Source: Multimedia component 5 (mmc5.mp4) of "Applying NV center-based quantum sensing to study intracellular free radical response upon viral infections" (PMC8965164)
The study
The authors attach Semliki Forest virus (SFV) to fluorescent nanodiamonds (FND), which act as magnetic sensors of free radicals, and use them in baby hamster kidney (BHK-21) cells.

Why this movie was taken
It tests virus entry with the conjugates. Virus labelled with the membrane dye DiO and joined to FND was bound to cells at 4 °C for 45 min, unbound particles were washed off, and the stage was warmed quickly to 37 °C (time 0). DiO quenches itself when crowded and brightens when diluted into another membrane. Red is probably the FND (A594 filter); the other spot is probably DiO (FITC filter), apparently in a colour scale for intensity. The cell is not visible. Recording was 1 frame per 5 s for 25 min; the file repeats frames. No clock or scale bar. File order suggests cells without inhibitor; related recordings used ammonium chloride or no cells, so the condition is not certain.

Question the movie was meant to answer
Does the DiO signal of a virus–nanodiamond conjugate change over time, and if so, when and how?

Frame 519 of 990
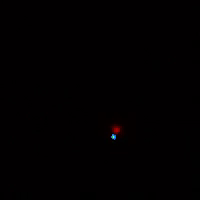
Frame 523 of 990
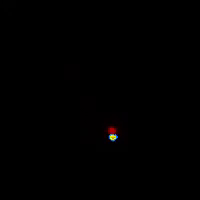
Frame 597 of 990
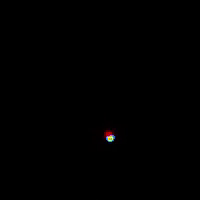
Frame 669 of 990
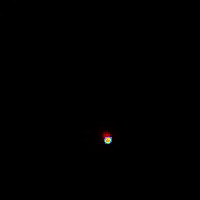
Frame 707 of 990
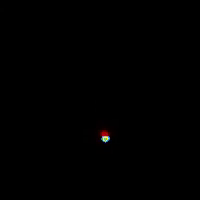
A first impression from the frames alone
One step-like DiO rise, lasting to the end, with little shift of the spot and a nanodiamond swing in the same step. Seen: between frames 519 and 523 the DiO core goes from the middle to the upper part of its scale and the spot roughly doubles in area. It stays high to frame 985. In that step the DiO centre moves only a small fraction of its width, while the diamond swings about 30 degrees. Known: DiO dequenches when diluted into a larger membrane. Inference: E1-driven hemifusion or fusion in a confined membrane is likeliest. The nearly unmoved centre weakens a second virus arriving from the side, though not one arriving from above or below. The swing could mean the attachment geometry changed as the envelope merged, or it could be coincidence.

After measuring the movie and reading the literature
Published virus-fusion brightening, with an unremarkable diamond swing
In one virus–nanodiamond pair the membrane dye really does brighten and stay bright, but the paper already plots this as fusion, the colour scale makes one jump out of a two-minute rise, and a link between the jump and the diamond's swing rests on one event and was not established.

The test this finding most needs, whether diamond turns cluster at brightening in many conjugates, cannot be run: there is 1 conjugate in uninhibited cells and 1 large step.

Alphaviruses enter cells in endosomes and merge their envelope with the endosomal membrane at low pH. Crowded dye in the envelope then dilutes and brightens. The reader saw one step-like brightening of a virus joined to a nanodiamond, a nearly unmoved dye centre, and a swing of the diamond in the same step.

The brightening is real. At frame 523 the dye area goes from 24 to 56 pixels and stays high. It is the largest dye step of 246, while the dye centre moves an ordinary 0.7 pixels. The diamond moves 4.35 pixels, the largest of 246, with a 28-degree turn; one mask on both frames keeps that shift.

Two parts need correcting. First, it is not one step. The signal climbs from about frame 420, with smaller rises at 459 and near 500. The authors' trace climbs from about 0.8k to 2.2k over two minutes, and the last jump is about a third of it. The colour scale exaggerates that jump, and a fixed-width spot crossing a threshold predicts the doubled area. Second, the swing is not distinctive in this movie: 5 other steps turn further, and the dye falls in 3 of them.

Some measurements favour a link. Before the step, diamond displacement correlates with dye change in either direction (0.43), turning halves afterwards, and neither diamond control has a reliable turn this large. Movement along the optical axis and overlap could produce the correlation, and the controls move differently. By eye, one sudden shift occurs under ammonium chloride.

The diamond dims before the step and recovers in it, so focus probably inflates the jump. It does not explain it all: the diamond only regains its former brightness while the dye doubles. Displayed dye also drifts up slowly without cells, although the published control is flat. The background changes at 523 here only, perhaps a compression refresh.

Lipid mixing is the best explanation, about 75% (inference); its cause was not tested here. A second virus arriving along the optical axis is not excluded. Hemifusion and full fusion cannot be separated (PMC7413472 says so for its assay).

The paper shows this particle in Fig. 3e, plots it in Fig. 3h and calls it fusion. Only the swing is left, and it is unproven. Interest is low.

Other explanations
1. Focus or z movement as sole cause (about 7%). For: the diamond dims from frame 497 and recovers in the same step. Against: at frames 180-380 it was as bright with DiO about half; the gain lasts. It probably inflates the last step.
2. A second DiO particle from above or below (about 10%). For: two-fold gain, no axial view, staged rise; mmc2 shows two DiO spots drawing together. Against: no approaching spot, little centre shift. Not excluded.
3. Display change or splice at 523 (about 5%). For: background shift only here. Against: Fig. 3h shows the same rise; one linear time map fits both sides; diamond brightness matches that before the dim spell. A codec refresh is the simplest reading (inference).
4. Swing linked to fusion (about 10-15%). For: largest diamond displacement falls on the largest DiO step (1 of 1); second largest, at 459, has a small DiO rise; excluding 523, displacement correlates with absolute DiO change before it (Spearman 0.43; angle 0.30; n=129); mean turn per step halves afterwards (8.1 to 4.2 deg); reliable large turns are absent from both diamond controls. Against: the correlation includes decreases and can come from z motion and overlap; after the step it is 0.13 (p=0.15); 5 larger turns, 3 with DiO falling; mmc6 has a sudden shift under ammonium chloride. The controls differ in motion and separation, so their zero counts do not test fusion.
5. Detachment of dyed membrane from diamond: against, separation 7.6 to 6.3 px, within the earlier and later spread.

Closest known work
Nearest: PMC8965164 (source, opened): same particle, same rise, called fusion. Left as new: only the diamond's movement in that step, unproven. PMC7413472 (opened): chikungunya virus, DiD, 1 frame/s; a sudden more-than-two-fold rise within 1-2 s defined as hemifusion, some particles nearly static before it; same assay and genus, no attached particle. PMC2592694 (opened): dengue, DiD dequenching as fusion in living cells; no orientation seen in the passages read. PMC5638882 (opened): nanorods turn during endocytosis and after release; cargo turns without fusion, no virus. PMC7240151 (abstract only): quantum dots on viral envelopes. No paper linking a particle swing to viral lipid mixing appeared in 6 searches; that absence is weak.

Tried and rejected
Could not be run: raw channels, depth, content marker, many conjugates. Done: frame-difference scan for splices; background check in all movies; colour-table inversion (coarse: colour-coded, compressed, overlaid with red); common-mask refit (masking did not make the shift); fixed-width area prediction (explains the doubling); ranks and correlations of swings with DiO change; similar metrics on mmc2, mmc4, mmc6, mmc7. mmc6 angles suffer from overlap: 5 turns of 28 deg or more, none with separation above 1 px; its displayed DiO has a step of 0.56 of the median. mmc4 fluctuates, largest step 0.32. One script failed for a missing library.

